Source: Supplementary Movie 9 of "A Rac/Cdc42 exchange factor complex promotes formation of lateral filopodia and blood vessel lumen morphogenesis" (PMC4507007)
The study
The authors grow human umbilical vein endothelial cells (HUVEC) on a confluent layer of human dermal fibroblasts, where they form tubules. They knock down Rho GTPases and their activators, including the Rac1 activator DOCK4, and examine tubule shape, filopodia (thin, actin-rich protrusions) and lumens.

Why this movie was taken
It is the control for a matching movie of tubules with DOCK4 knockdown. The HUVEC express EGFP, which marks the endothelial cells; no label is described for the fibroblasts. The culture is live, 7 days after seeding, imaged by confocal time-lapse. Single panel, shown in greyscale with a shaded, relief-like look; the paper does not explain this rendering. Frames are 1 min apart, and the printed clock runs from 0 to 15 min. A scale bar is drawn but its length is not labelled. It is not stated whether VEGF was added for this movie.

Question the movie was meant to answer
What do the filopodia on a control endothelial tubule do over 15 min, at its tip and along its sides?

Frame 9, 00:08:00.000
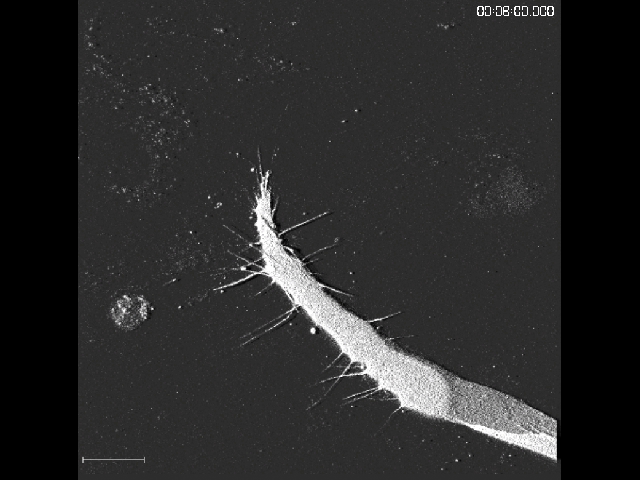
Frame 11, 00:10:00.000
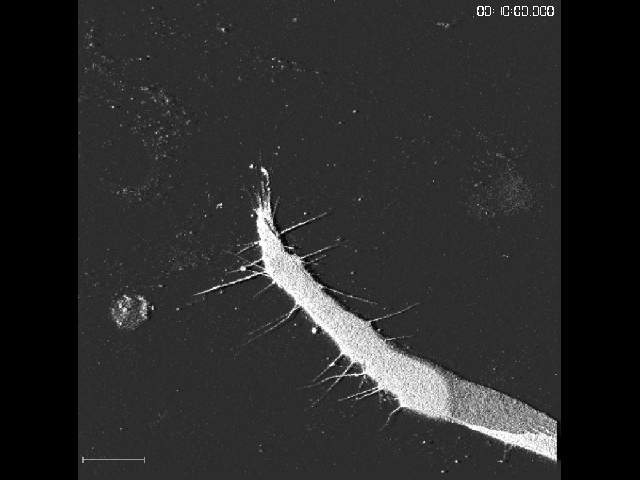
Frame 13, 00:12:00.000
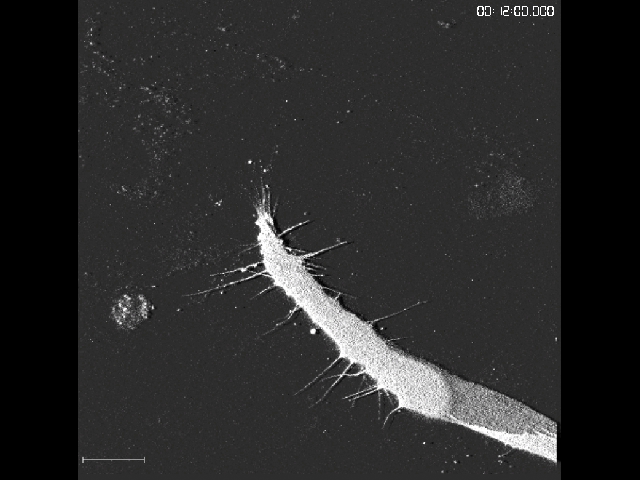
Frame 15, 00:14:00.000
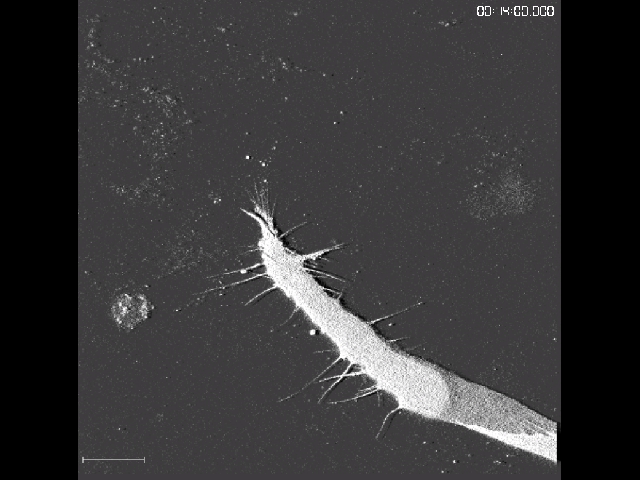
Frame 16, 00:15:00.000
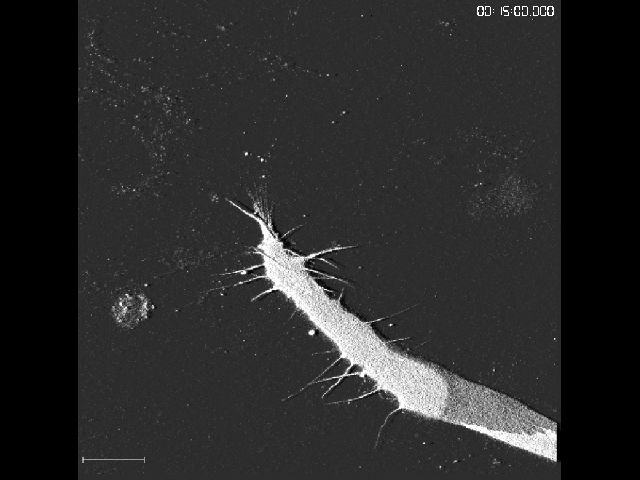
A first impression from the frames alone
Material ahead of the tip moves away from the sprout, starting before the strand breaks. Seen: the bright spot beside the tip holds nearly still until about 8 min, then moves forward every minute, by roughly a quarter of a scale bar at 15 min, faster late on. The two strand remnants move with it after 12 min. A small cluster to the side moves less, and the bead on the denser flank hardly moves, so drift of the whole field cannot explain it. Established: in collagen gels, markers move away from a relaxing sprout (PMC6946139). Inference: the matrix recoils as the receding tip loses traction. The slow, multi-minute course suggests viscoelastic recovery more than one elastic snap. Fibroblast pulling or a push from the new process could also contribute. If confirmed, ordinary loss of a probe would come with a measurable local release of force.

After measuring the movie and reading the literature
Specks ahead of a retreating vessel tip move
In one movie, as the tip of a growing human vessel tube pulls back, a bright spot and a few dots close ahead of it drift away from the tip, but what moves them (springy material let go by the tip, or unlabelled fibroblasts underneath) was not tested.

What cannot be tested comes first. This is one event at one tip. No marker shows where the specks sit, the fibroblasts are unlabelled and no other movie can repeat it: the knockdown movie lacks a collapsing strand and trackable specks ahead, and the other two opened have hourly frames. The motion is seen; its cause is not.

The motion is real. The bright spot beside the tip, followed in 16 of 16 frames, makes almost no forward progress until 8 min, apart from a 4.5 px sideways creep, then moves 16.5 px by 15 min, nearly all of it away from the tip. That is a quarter of the scale bar. Its speeding up is more than noise. Of seven specks followed by hand over frames 13-16, five move away from the tip and two toward it. Only three, the spot and two strand remnants, exceed all 39 background tracks. Of 12 automatic tracks farther ahead, none moves more than 5.4 px and only half point outward. So the motion is local.

Simple recoil meets several difficulties. A single release should give slowing motion, but the spot speeds up. It did not advance while the long strand withdrew. Its speed shows no positive correlation with the retreat of the solid front (-0.35, seven pairs). Two specks move 11-14 px toward the tip side over frames 9-16, though in frames 13-16 alone they stay within the largest background motion.

The fibroblast reading, which I slightly prefer, has no direct support either. Many nuclei and speckled outlines surround the tubules in Supplementary Fig. 3, but the most cell-like speckled patch in this movie hardly moves. Recoil keeps the near-radial path and the concentration of motion close to the tip. I put them at about 45% and 40%. The specks also lie on former filopodia, so a recoil could be of membrane remnants and not of matrix.

The source paper says only that filopodia extend and retract, and neither Fig. 3 nor Supplementary Fig. 3 tracks specks. The idea is in print: beads move away from retracting endothelial lamellipodia, attributed to bond breakage and viscoelastic recovery (PMC4763258). The paper the reader cited reports beads moving toward its main untreated retracting protrusion (PMC6946139). What remains is one possible new case in a coculture. A fibroblast label with matrix beads across many tips would decide.

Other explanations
1. Recoil of matrix or of tensed retraction fibres as the tip loses traction: about 40%, effectively level with the preferred reading. For: near-radial direction; the largest motion is nearest the tip (3 of 7 specks above all background, all close); onset during tip collapse; published beads do this at retracting lamellipodia (PMC4763258). Against: speeding up rather than slowing, no forward response to the main strand withdrawal, no positive correlation with front retreat, E and F moving inward, and 12 automatic tracks ahead showing no outward field (6 of 12 outward). The specks lie on former filopodium or strand paths, so even a recoil may be of membrane remnants, not bulk matrix. Gradual release could rescue it.
2. Push by the new process at frames 14-16: about 5%. Against: motion starts at frame 9 and the process never reaches the spot.
3. Drift, focus or rendering: about 5%. For: the round cell dims by about 20% and some regions shift by 2-4 px in opposite senses. Against: this cannot give 16 px.
4. Mis-tracking: about 5%; small for the bright spot, larger for the faint dots.

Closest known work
PMC4763258 (passages read), nearest: beads in collagen move radially away from retracting lamellipodia of endothelial sprouts ("release"), attributed to bond breakage and viscoelastic recovery. Same direction and same proposed cause; differs in having beads, 3D displacement and no fibroblasts. Left as new: only one uncontrolled event in a fibroblast coculture, with accelerating motion.
PMC6946139 (passages read), the reader's citation: in its main untreated retraction beads move TOWARD the protrusion, with increased pulling; relaxation is the cytochalasin D case. So it does not support the reading without qualification.
PMC6414652 (passages read): adhesion failure gives sudden matrix recoil at the trailing edge of single cells in fibrous matrices.
PMC6750930 (search result only): membrane fragments left by retracting macrophage filopodia.

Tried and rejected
Whole-field drift, duplicate frames and frame 15 brightness were excluded. My earlier statement that the late speeding up coincides with front retreat was tested and dropped. My earlier decay-with-distance argument is narrowed: it rests on the bright spot and one far dot. Automatic linking of the side-flank dots (rd1, rd2) and dot D jumped between neighbours and was not used. Patch correlation on mottled regions scored poorly (0.2-0.6) and was not used, nor was the scale bar as a drift reference. A first registration of the knockdown movie had a rounding bug; a check replaced it, and only its tip and tubule values (5-7 px, whole tubule) are used. Identity of E and F before frame 7 is uncertain. E and F positions in frame 13 were rounded from peaks in a check.

